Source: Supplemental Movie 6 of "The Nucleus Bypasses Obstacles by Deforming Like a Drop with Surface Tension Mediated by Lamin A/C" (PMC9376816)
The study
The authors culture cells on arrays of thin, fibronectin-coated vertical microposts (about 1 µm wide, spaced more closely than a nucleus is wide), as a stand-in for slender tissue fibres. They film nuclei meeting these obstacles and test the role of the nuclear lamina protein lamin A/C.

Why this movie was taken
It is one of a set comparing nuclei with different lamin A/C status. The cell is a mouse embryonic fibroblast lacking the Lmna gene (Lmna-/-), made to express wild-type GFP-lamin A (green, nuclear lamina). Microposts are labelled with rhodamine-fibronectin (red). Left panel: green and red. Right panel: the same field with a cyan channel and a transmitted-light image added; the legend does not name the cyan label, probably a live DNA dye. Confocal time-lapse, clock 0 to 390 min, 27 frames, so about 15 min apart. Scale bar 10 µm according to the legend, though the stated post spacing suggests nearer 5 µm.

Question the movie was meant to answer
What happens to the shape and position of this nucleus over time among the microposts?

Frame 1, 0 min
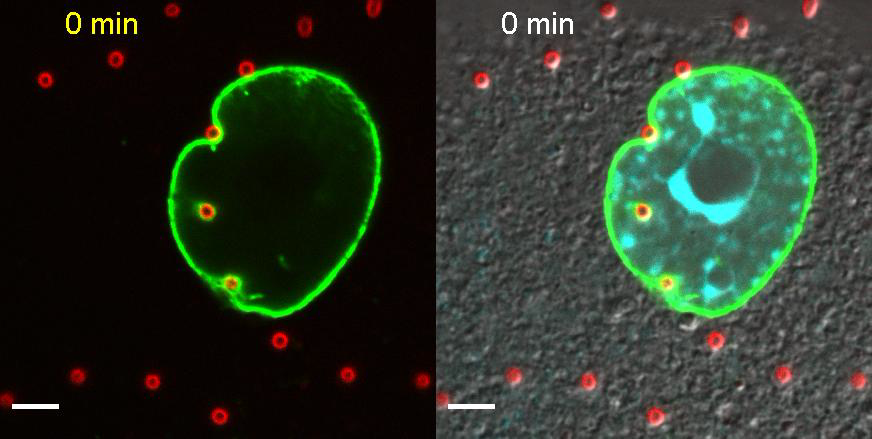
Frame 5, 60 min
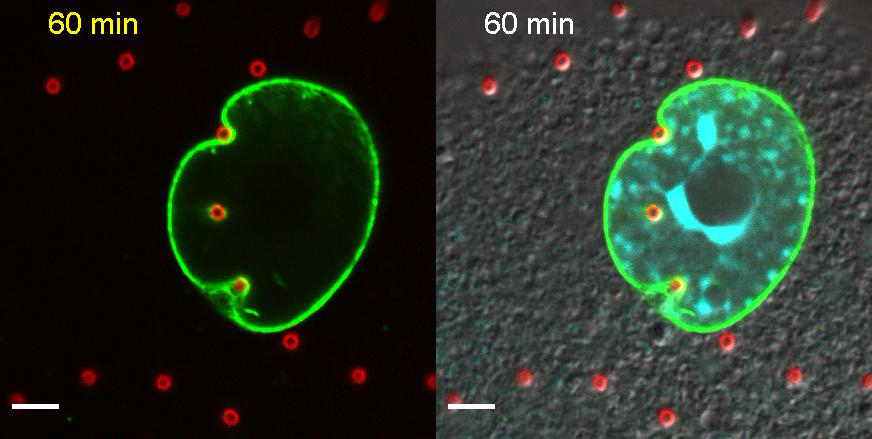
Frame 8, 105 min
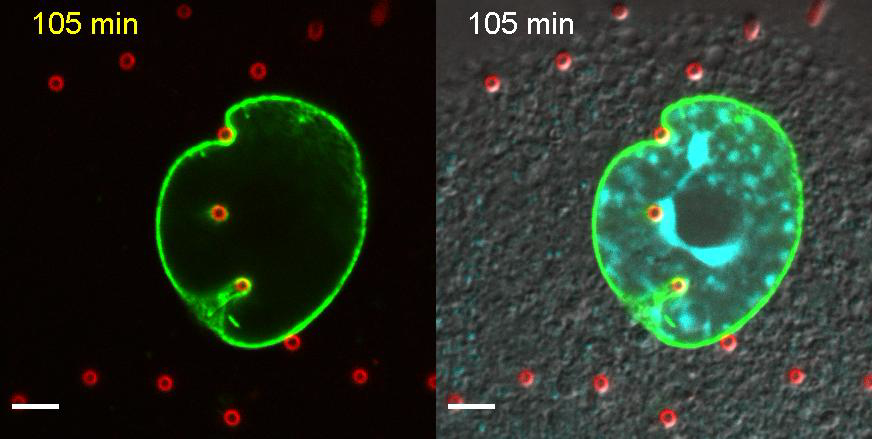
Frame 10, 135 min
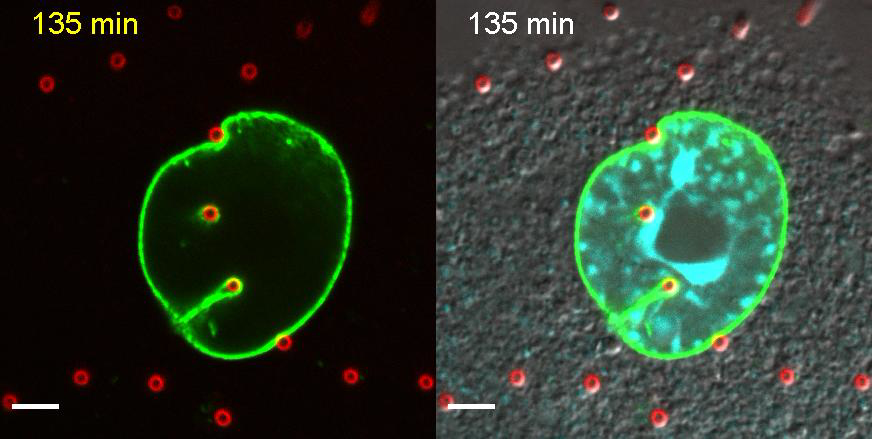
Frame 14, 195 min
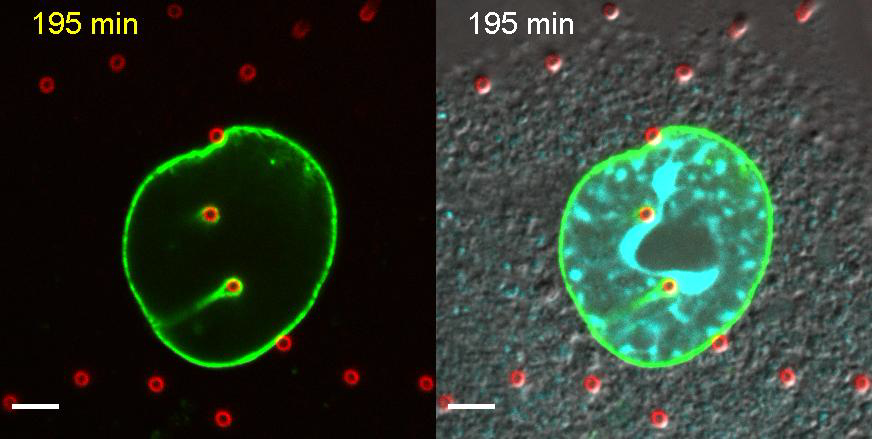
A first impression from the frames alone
A heterochromatin bridge catches on the inner post and is drawn round it before thinning and losing continuity. Frames: a thin strand already links the upper chromocentre to the nucleolar cap at the start. As the nucleus advances, the strand bends round the inner post (about 195 to 255 min), and both the chromocentre and the cap grow tails pointing back to that post. By 315 to 345 min only faint strands remain and the cap arm is shorter. Established knowledge: mouse chromocentres and perinucleolar heterochromatin can be physically connected. Inference: a lamina-lined pocket works as a hook that loads a chromatin tether for more than an hour, a natural pulling test inside a living nucleus. Release could mean slippage over the pocket tip, viscoelastic flow or breakage.

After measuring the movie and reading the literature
Post inside a moving nucleus bends dense DNA
In one filmed mouse cell nucleus sliding past a thin post, a band of dense DNA joining two dense regions was folded around the post into a hairpin, roughly doubled in length and faded over about two hours, while the DNA around it flowed past too and nothing visibly sprang back.

This rests on one bridge in one nucleus, from one optical plane every 15 min. A z-stack, a heterochromatin label and faster frames, which the mechanism needs, do not exist here, and none of three other DNA-labelled movies opened gave a clean repeat.

As the nucleus migrates left, a fixed post lined with lamin A moves through its interior. A faint DNA strand joins a large chromocentre to the dense cap on the nucleolus. It is seen at the start, but its dimmest point is near nucleoplasm level until about 105 min. From 120 min the connection is clearly continuous and it is brightest at 195-225 min. Between 195 and 255 min it is bent into a hairpin round the leading side of the post. Its path grows from 83 to 136 pixels by 255 min and about 165 by 270-285 min, robust to endpoint placement, while its ends stay 67-80 pixels apart.

The white crescent on every post could imitate the loop. With grey light subtracted, outer posts give little signal and the inner post a great deal through 255 min; from 270 min it is ambiguous. Continuity falls below nucleoplasm level by about 300 min. Flow, breakage and slipping out of plane cannot be told apart.

The first reader's observation stands, with loss somewhat earlier than stated. The "loaded tether" is not established. The chromocentre moves forward within the nucleus and makes no jump when continuity is lost. Neighbouring DNA spots move forward too; the average difference is 0.3 pixels per interval, SD 1.3. Against my reading, the chromocentre trails them by 1-3 pixels in frames 17-20, when the hairpin is stretched, and trails the measured flow similarly. Spots ahead of it mostly moved less still, so a velocity gradient would do, but a small drag by the strand is possible. The lower lobe moves backwards and the wake becomes streaked.

The most economical account, inferred, is a post ploughing through soft, shearing nuclear contents and folding a heterochromatin junction that lay in its way.

The source paper treats the nuclear surface and prints this experiment without DNA. Nearest in print is chromatin flow, nucleolar deformation and perinucleolar compaction in constrictions. What is left as new is one resolved link folded round an obstacle inside the nucleus. Next: z-stacks each minute with HP1 or satellite label and 53BP1, over many nuclei.

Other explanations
1. Load-bearing tether that slips or breaks (about 20%). For: strand exists before contact, pointed tails, 1-3 px lag per interval in frames 17-20. Against: no overall hold-back, no recoil at 15-min sampling. A small load or a fast recoil is not excluded.
2. Strand slips over or under the post or leaves the focal plane, at least at the end (about 10%). For: single plane, fading, changing late texture. Against: loop hugs the post for several frames in one section; the paper reports invaginations through the nuclear thickness, but not for this post.
3. Chance overlap of separate objects, crescent or colour bleed (about 5%). Against: above-background continuous path in frames 9-18 and outer-post controls.
4. Rotation or shear of the interior without a post effect: contributes, but cannot alone give a hairpin centred on the post.

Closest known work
PMC11574006 (opened; nearest): confined migration deforms the chromatin network and nucleoli, with mapped chromatin flow and perinucleolar compaction. Same: dense perinucleolar chromatin and nucleolus deform as a nucleus passes an obstacle. Differs: constriction outside the nucleus; no internal post and no wrapped, lengthened bridge in the passages read. Left as new: one resolved bridge folded round an intranuclear obstacle and lost without visible recoil.
PMC10786458 (opened): heat-driven chromatin displacement reversible within seconds; nucleolus adheres to chromatin. Differs: seconds and reversible, against hours here.
PMC5578258 (opened): DNA-poor slits in nuclei on micropillars. Differs: static, no bridge.
PMC11988277 (search opening only): constitutive heterochromatin and nuclear mechanics, bulk.
PMC12359041 (search opening only): simulations of peripheral heterochromatin tethering.

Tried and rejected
Post crescent imitating the loop: rejected for frames 9-18, not for 19 onward. Stage drift: rejected. Hand-set endpoints as cause of the lengthening: rejected by jitter. Tether hold-back: no overall effect, but a small lag in frames 17-20 remains. Recoil: not found; spot tracking resolves shifts of a few pixels, but faster events are invisible. Path tracing after frame 20 takes a short cut behind the post and is not a strand length. Thickness and mass: abandoned because of clipping and red blanking. Repeats in Movies 4, 5, 7: no clean test; Movie 1 has no DNA channel.

